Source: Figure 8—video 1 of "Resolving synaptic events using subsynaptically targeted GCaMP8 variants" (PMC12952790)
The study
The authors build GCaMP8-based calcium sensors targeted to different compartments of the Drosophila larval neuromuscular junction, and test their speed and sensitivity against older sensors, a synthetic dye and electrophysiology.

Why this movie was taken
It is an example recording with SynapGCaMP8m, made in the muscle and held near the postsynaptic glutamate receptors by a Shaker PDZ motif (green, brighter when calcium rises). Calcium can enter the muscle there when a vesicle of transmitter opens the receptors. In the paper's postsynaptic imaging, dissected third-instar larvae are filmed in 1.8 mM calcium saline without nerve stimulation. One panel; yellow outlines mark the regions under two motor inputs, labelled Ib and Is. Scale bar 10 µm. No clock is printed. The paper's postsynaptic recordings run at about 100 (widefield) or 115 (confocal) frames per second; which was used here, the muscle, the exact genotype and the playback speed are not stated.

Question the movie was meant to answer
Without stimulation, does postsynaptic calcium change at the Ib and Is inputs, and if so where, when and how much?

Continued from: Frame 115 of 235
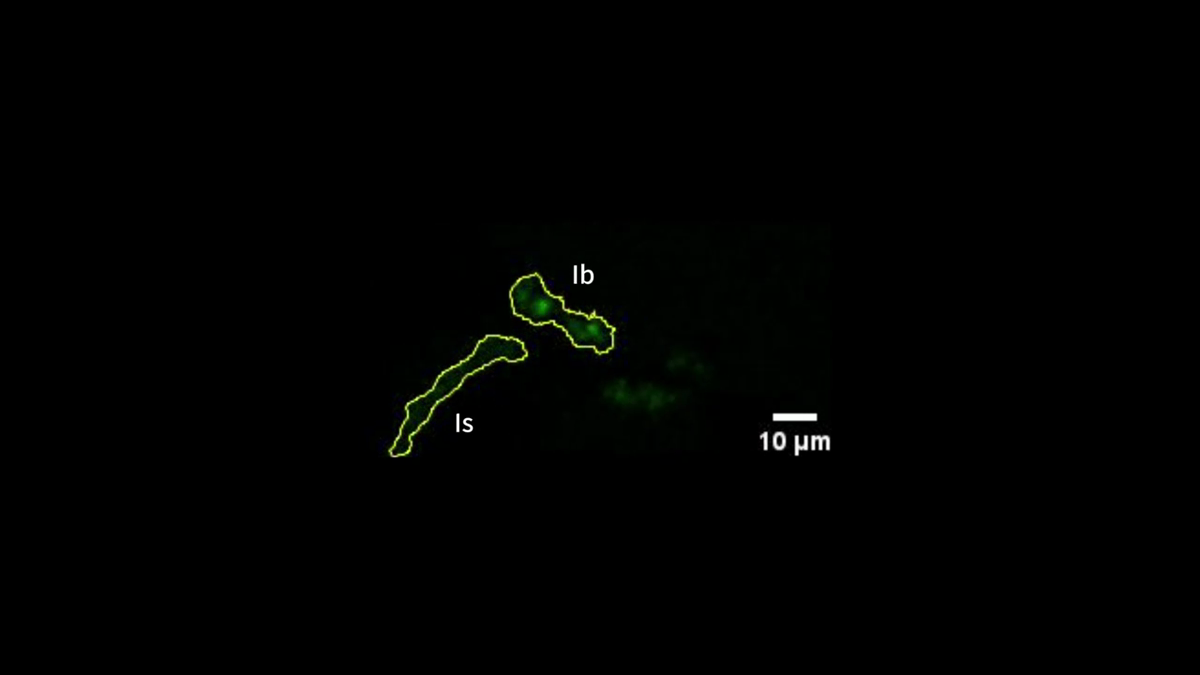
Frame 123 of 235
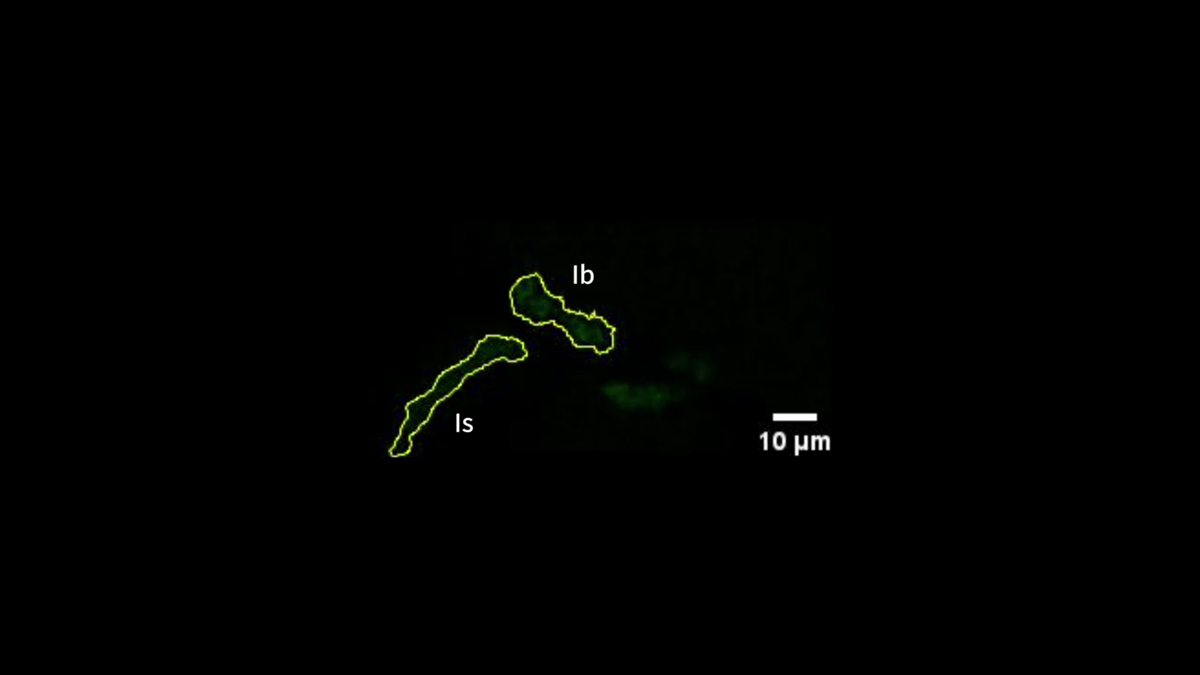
The muscle clears calcium from both Ib lobes, but the farther lobe takes up calcium once more before it reaches rest. The spot that appeared there at 115 dims steadily from frame 116 to 118, as expected once the receptors close and calcium is buffered and removed, so it can now be called a likely spontaneous release. The nearer lobe, which took up calcium earlier, also recovers earlier, and the neck stays dim throughout. Each patch of postsynapse therefore runs its own rise and decay.

At 119 SynapGCaMP8m jumps within one frame at a point about 2 µm from the old spot, where it had been near baseline at 118, stays bright at 120 and fades from 121 to 123. Spreading calcium should arrive gradually and weaken with distance, and noise should not last two frames at this strength, so a second release at a neighbouring active zone of the same bouton is more likely.

Is and the unoutlined postsynapse show no clear release.

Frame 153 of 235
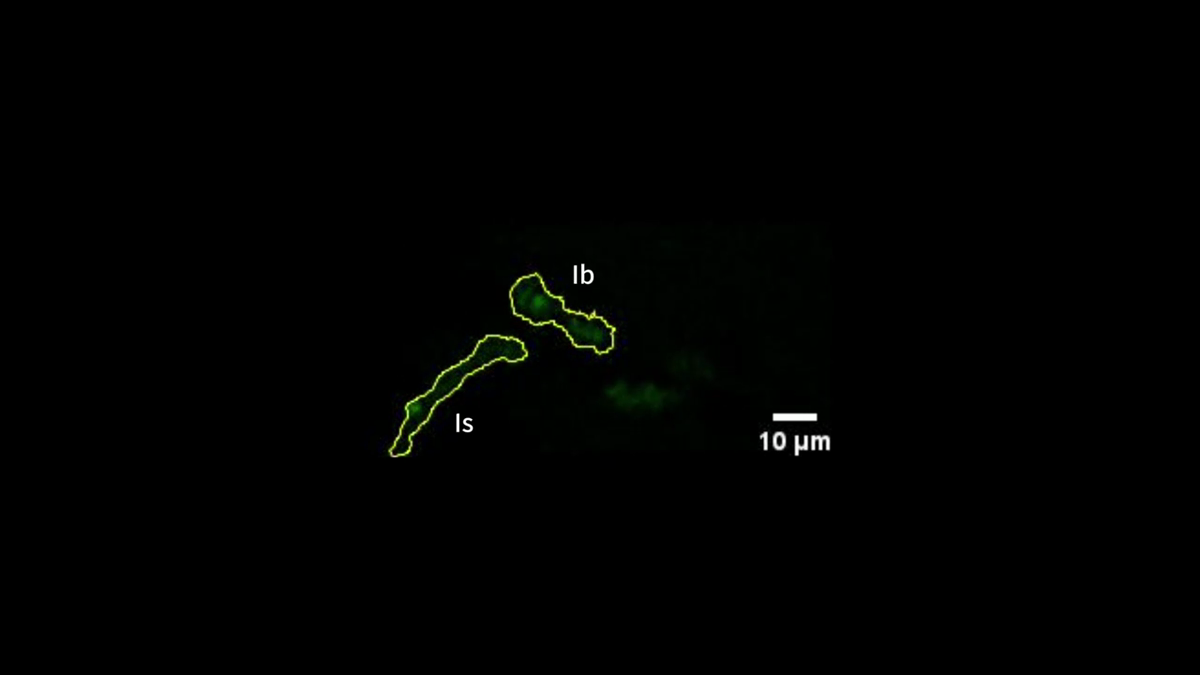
The muscle rests through most of this interval, then takes up calcium under both inputs within a few frames. In the farther Ib lobe, SynapGCaMP8m jumps at frame 151 in a spot about 3 µm across, which has already lost more than half its rise by 153. In the same frame the broad end of Is brightens weakly for two to three frames. At 153 the Is swelling near its tapered end lights up strongly as the Ib spot fades. The other Ib lobe and the rest of Is stay dim, whereas an impulse in either neuron would be expected to recruit many sites. Independent spontaneous releases overlapping by chance are therefore the simplest reading, though the swelling has not yet been seen to fade.

The Is swelling also brightened at frames 52, 65 and 107, so active zones there may release more readily than their neighbours.

A small spot in the unoutlined postsynapse at 127–128 fades over about four frames, a weak candidate release; later specks there match the flicker. Between about 130 and 150 no site rises clearly above that flicker.

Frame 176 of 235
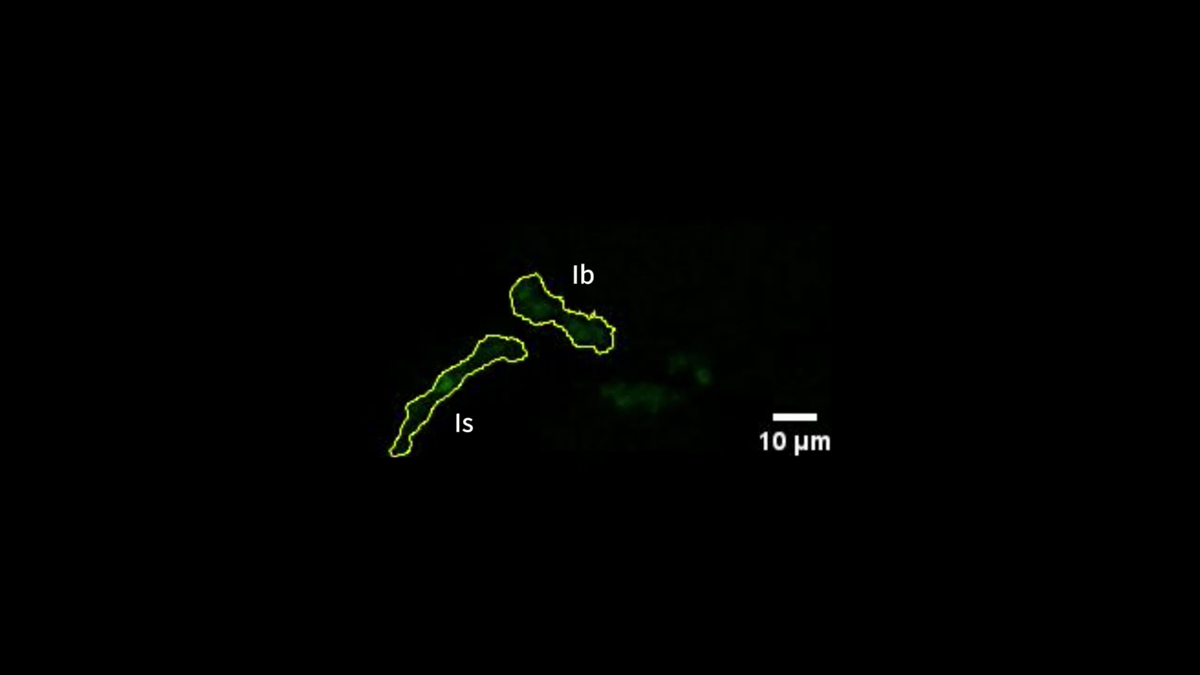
The muscle clears calcium under both inputs, then takes it up again in the same Is swelling. The swelling peaks at frame 154 and is near baseline by 158; the Ib spot fades slightly earlier. At 159 SynapGCaMP8m jumps once more in the swelling, nearly as strongly and in almost the same place, stays bright at 160 and fades by about 163. Two releases five to six frames apart suggest one active zone in a brief high-activity state, or two close neighbours; transient hot spots of spontaneous release are known at this junction [PMC12034645]. A weak spot in the farther Ib lobe at 160–161 is too close to the flicker to call.

The dim patch beyond the main unoutlined postsynapse, active weakly at 34 and 39, then takes up calcium at its Ib-facing end from 166 to 168 and fades sharply. At 175–176 a weaker spot appears about 8 µm away, at its other end. This patch is therefore probably postsynaptic membrane facing several release sites.

Also at 176, calcium enters the middle of Is while the swelling stays dim. This area was active at 14, 58 and 100, so Is reuses at least two areas independently.

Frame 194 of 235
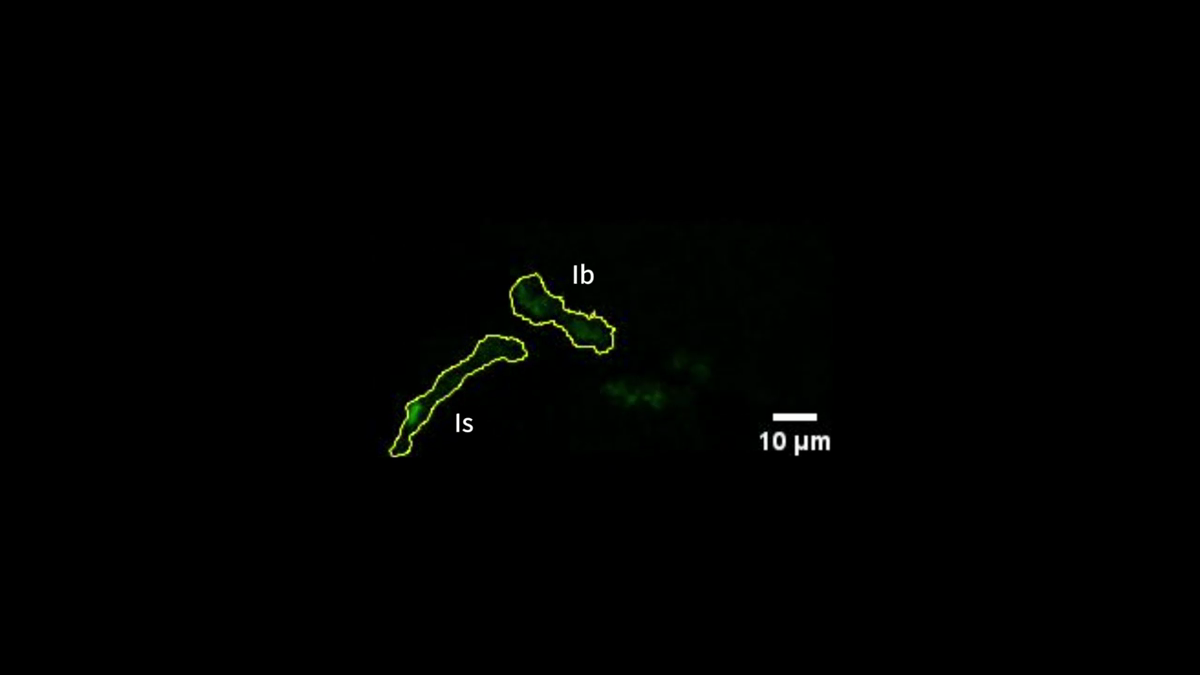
The muscle takes up more calcium in the middle of Is, clears it, then after a rest takes up a much larger load in the Is swelling near its tapered end. In the middle, SynapGCaMP8m peaks at frame 177, is dimmer and more spread out by 179 and near baseline by 182–185, confirming a brief local event there. The broad end of Is brightens weakly at 178–179, in almost the same place as at 151, so it is a plausible small release. The spot in the far unoutlined patch fades over the same frames. A faint spot in the nearer Ib lobe at 184 is too weak to call.

The swelling is dark at 191, begins to rise at 193 and is bright at 194 over about 3 by 5 µm, the strongest Is signal so far, while the rest of the strip and Ib stay at rest. This is about its sixth event, against four in the middle, so releases cluster in both areas. Its events differ in brightness, so sensor amount alone is an unlikely cause. Vesicle content, receptors opened, near-simultaneous fusions or sampling nearer the peak could each contribute.

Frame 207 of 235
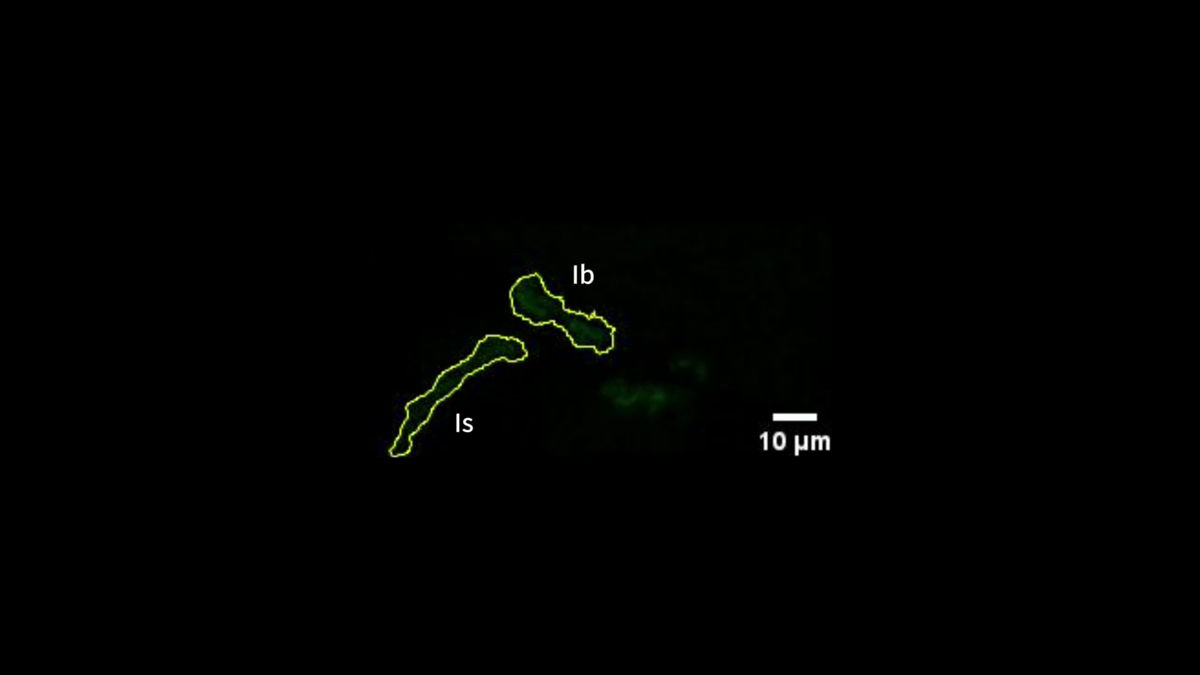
The muscle clears the large calcium load from the Is swelling and returns to rest, so the strongest Is signal now looks like a brief local release. SynapGCaMP8m is already clearly dimmer at frame 196, spread more evenly across the swelling, and only a faint trace remains at 198. That trace merges into baseline by about 201–203. Influx had therefore probably ended by 196. The evening-out fits calcium diffusing a few micrometres as it is buffered and removed, although a slight focus change could look similar.

The middle and broad end of Is never brighten in turn, so even this larger load stays within the swelling. It also clears about as quickly as the smaller Is events, which suggests that local buffering and removal were not overwhelmed.

No convincing new release follows. Ib and both unoutlined patches only flicker, again showing that calcium entry under one site need not accompany activity elsewhere.

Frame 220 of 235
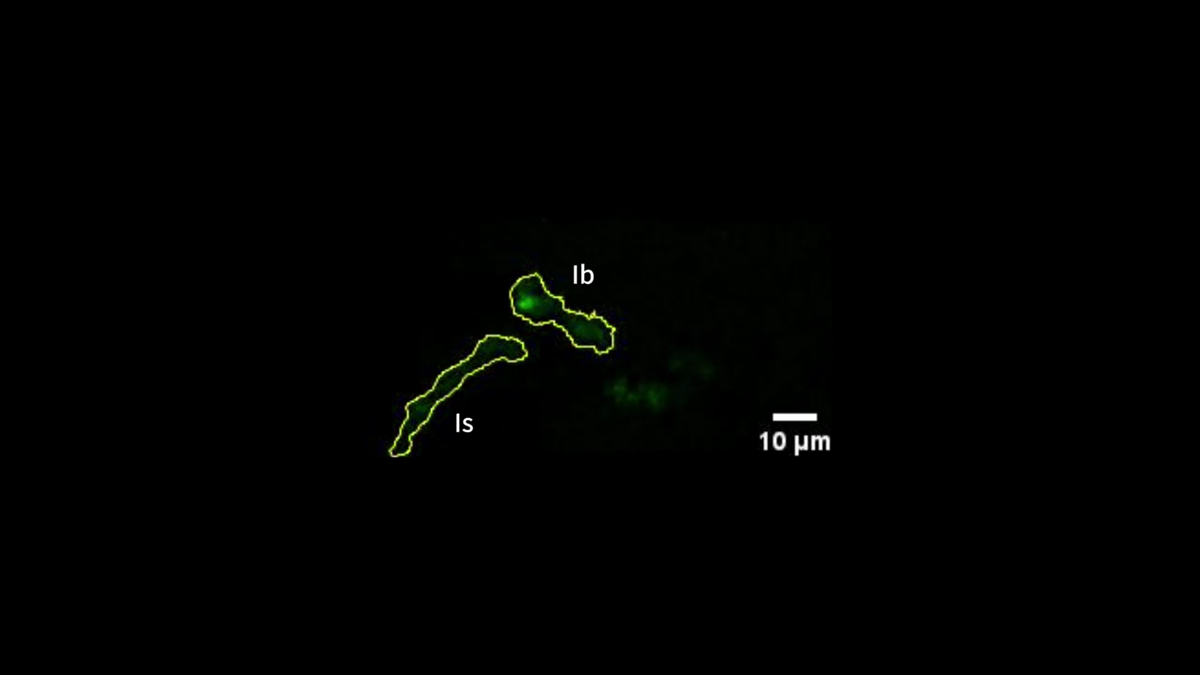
The muscle takes up calcium three times in this interval, twice in the farther Ib lobe and once under Is between them. At frame 208 SynapGCaMP8m jumps at the outer edge of the farther Ib lobe, in a spot 2–3 µm across, and fades over about three frames. After a quiet gap, the Is swelling near its tapered end brightens abruptly at 218 and is fading by 220. This event is dimmer than the larger ones there but has the same fast rise and slower fall, so it is probably a real release, about the seventh from this area.

At 219 calcium enters the farther Ib lobe again, strongly, and by 220 fills a spot about 4 by 3 µm, absent at 218 and about 5 µm from the one at 208. Two different active zones of the same bouton have therefore probably released. A dimmer glow reaches toward the neck, but that membrane was already mottled, so it need not be spreading calcium. The other Ib lobe stays at rest, which argues against an impulse in the Ib neuron. Both unoutlined patches only flicker.

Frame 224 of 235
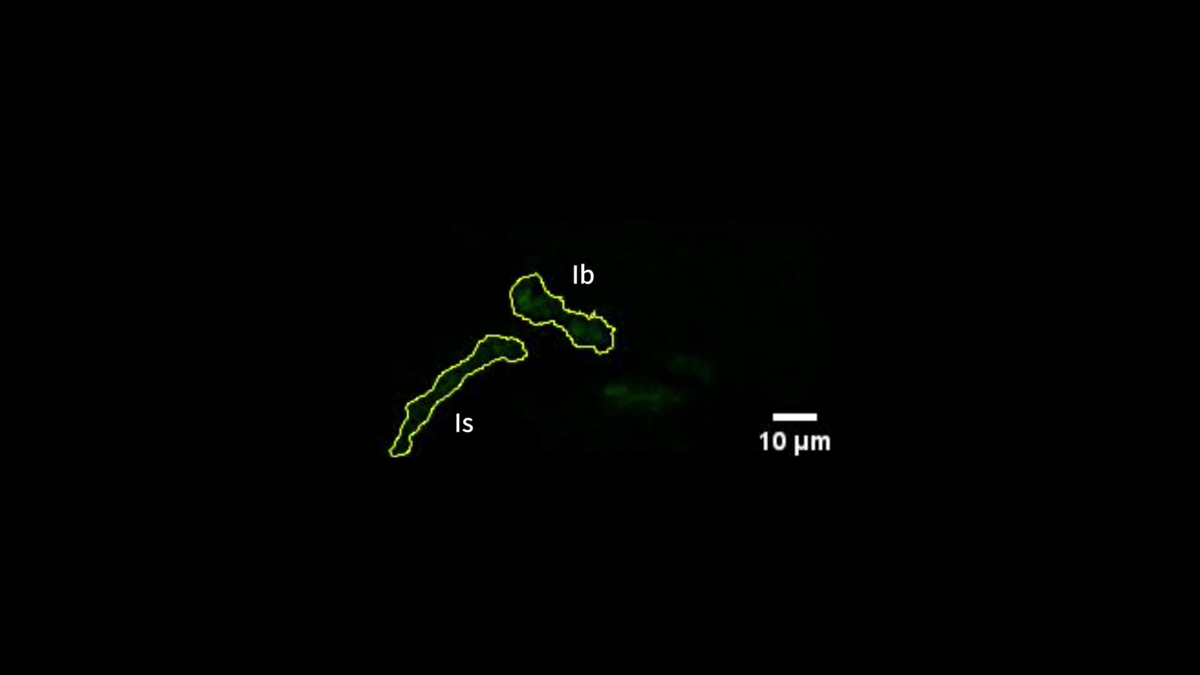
The muscle clears the calcium that entered the farther Ib lobe, so the spot at frame 220 now reads as a likely spontaneous release. SynapGCaMP8m drops most steeply by frame 221, to about half, shrinks to a weaker core at 222, and by 223–224 has nearly blended into the lobe's mottled resting signal. Having appeared within one frame, it takes about four to fade, as expected if receptors open briefly and calcium is then buffered, diffuses and is removed while the sensor unbinds.

The dim glow toward the neck does not advance as the core fades, and the neck stays dark. Any spread was therefore probably limited to the same lobe. This is about the lobe's sixth event, after those near frames 61, 115, 119, 151 and 208. Most are 2 µm or more apart, further than neighbouring active zones usually lie, so several zones of this bouton probably contribute rather than one.

The nearer Ib lobe stays near rest, and the Is swelling finishes clearing its own small event. Neither unoutlined patch rises above its flicker.

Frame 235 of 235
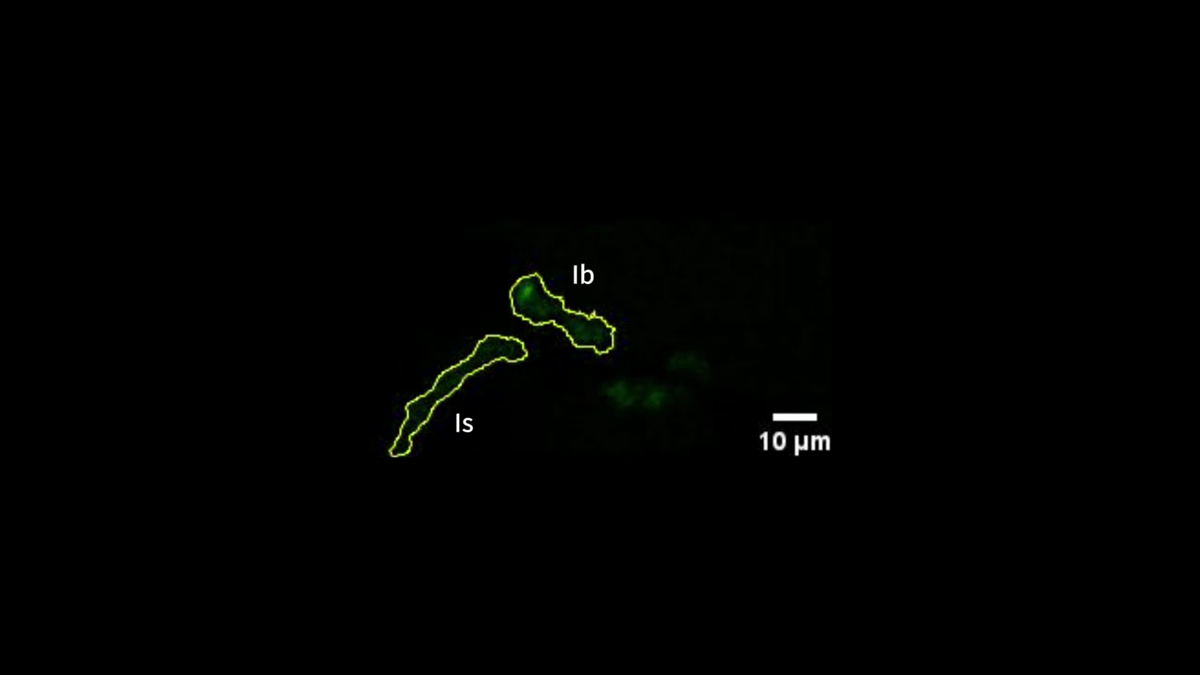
The muscle takes up calcium at the tip of Is and, at the very end, once more in the farther Ib lobe. At frame 229 SynapGCaMP8m jumps at the tapered tip of Is, far above its flicker, and fades over about three frames. A weaker event occurred close by at 20, so the tip too probably faces active zones that release at rest. A speck in the main unoutlined postsynapse at 231 is too brief to call.

In the farther Ib lobe, a faint spot at 233 lasts one frame and is close to the flicker. At 235 a brighter spot, about 3 µm across, appears 2–3 µm from where calcium entered at 208 and 220, while the other lobe and the neck stay dim. This is about the lobe's seventh event, but the movie ends before its decay can be seen.

Overall, without stimulation, postsynaptic calcium rises under both inputs in brief, local, mostly staggered events that recur in some areas, best explained by spontaneous vesicle release. The sample is too small, and brightness too dependent on sensor amount and focus, to compare Ib with Is in rate or calcium per event.

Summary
Each input appears to signal to the muscle through small, separate calcium entries. Spontaneous fusion of a vesicle probably opens glutamate receptors facing one active zone. Calcium enters there, SynapGCaMP8m brightens, and the signal fades as calcium is buffered, diffuses and is removed. The movie shows the calcium steps, not the vesicles or receptors.

Events begin early: the nearer Ib lobe and mid-Is at frames 13–14, the Is tip at 20, the Is swelling near its tapered end at 52 and mid-Is at 58. A busy run follows at 61–65 (both Ib lobes, the main unoutlined postsynapse, the Is swelling). Later events include the nearer Ib lobe (86, 98, 102, 113), the farther Ib lobe (115, 119, 151, 208, 219, 235), mid-Is (100, 176), the Is swelling (107, 153, 159, 194, 218) and the Is tip (229). The unoutlined patches release too, most strongly at 89–90. Frames 21–33 and 130–150 are quiet. Clear events span about 3–5 µm, rise in one or two frames and lose half their signal in about 1.5 frames on average, while neighbouring membrane stays near rest. At 100 frames per second that half-decay would be only 15 ms; GCaMP8m took about 137 ms in fly visual neurons, a different setting [PMC10060165], so these frames are probably spaced more widely.

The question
Yes: without stimulation, postsynaptic calcium rises under both inputs. "Where" is answered clearly: at several points in both Ib lobes, and in the Is swelling, mid-strip and tip. "When" is answered in frames, not seconds: about a dozen clear events under each input, irregular and mostly staggered. Ib and Is onsets fall within one frame of each other about as often as chance predicts, against a shared impulse. "How much" is answered only relatively: peaks reach roughly two to five times the resting signal above baseline, the Is rise at 194–195 being that input's largest. Ib has slightly larger absolute rises and Is larger rises relative to its dimmer rest, but display scaling and sensor amount are unknown. The movie therefore does not establish an Ib–Is difference in rate or size, although other work finds miniature events about 70% larger at Is [PMC9439677].

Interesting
1. The Is swelling is active about seven times, twice within six frames (153, 159). Single active zones usually release spontaneously less than once a minute [PMC9846329], and these events spread over nearly 4 µm, so several zones or a transient hot spot probably contribute. Confidence is moderate. Longer recordings, aligned with Brp staining, would test this.

2. The farther Ib lobe responds at different places: near the neck at 115, about 2 µm away at 119, and 5–7 µm away at 208 and 235. I am fairly confident these are separate sites, so events grouped by lobe need not share an active zone. Event localisation mapped onto Brp puncta would test this.

3. Is events in one area differ in brightness, from 218 (weak) to 194–195 (strongest). Vesicle content, receptors opened or near-simultaneous fusions could contribute, as could focus or sampling. Confidence in a biological cause is low. Faster imaging with simultaneous muscle electrophysiology, matching isolated events to miniature potentials, would help separate these.

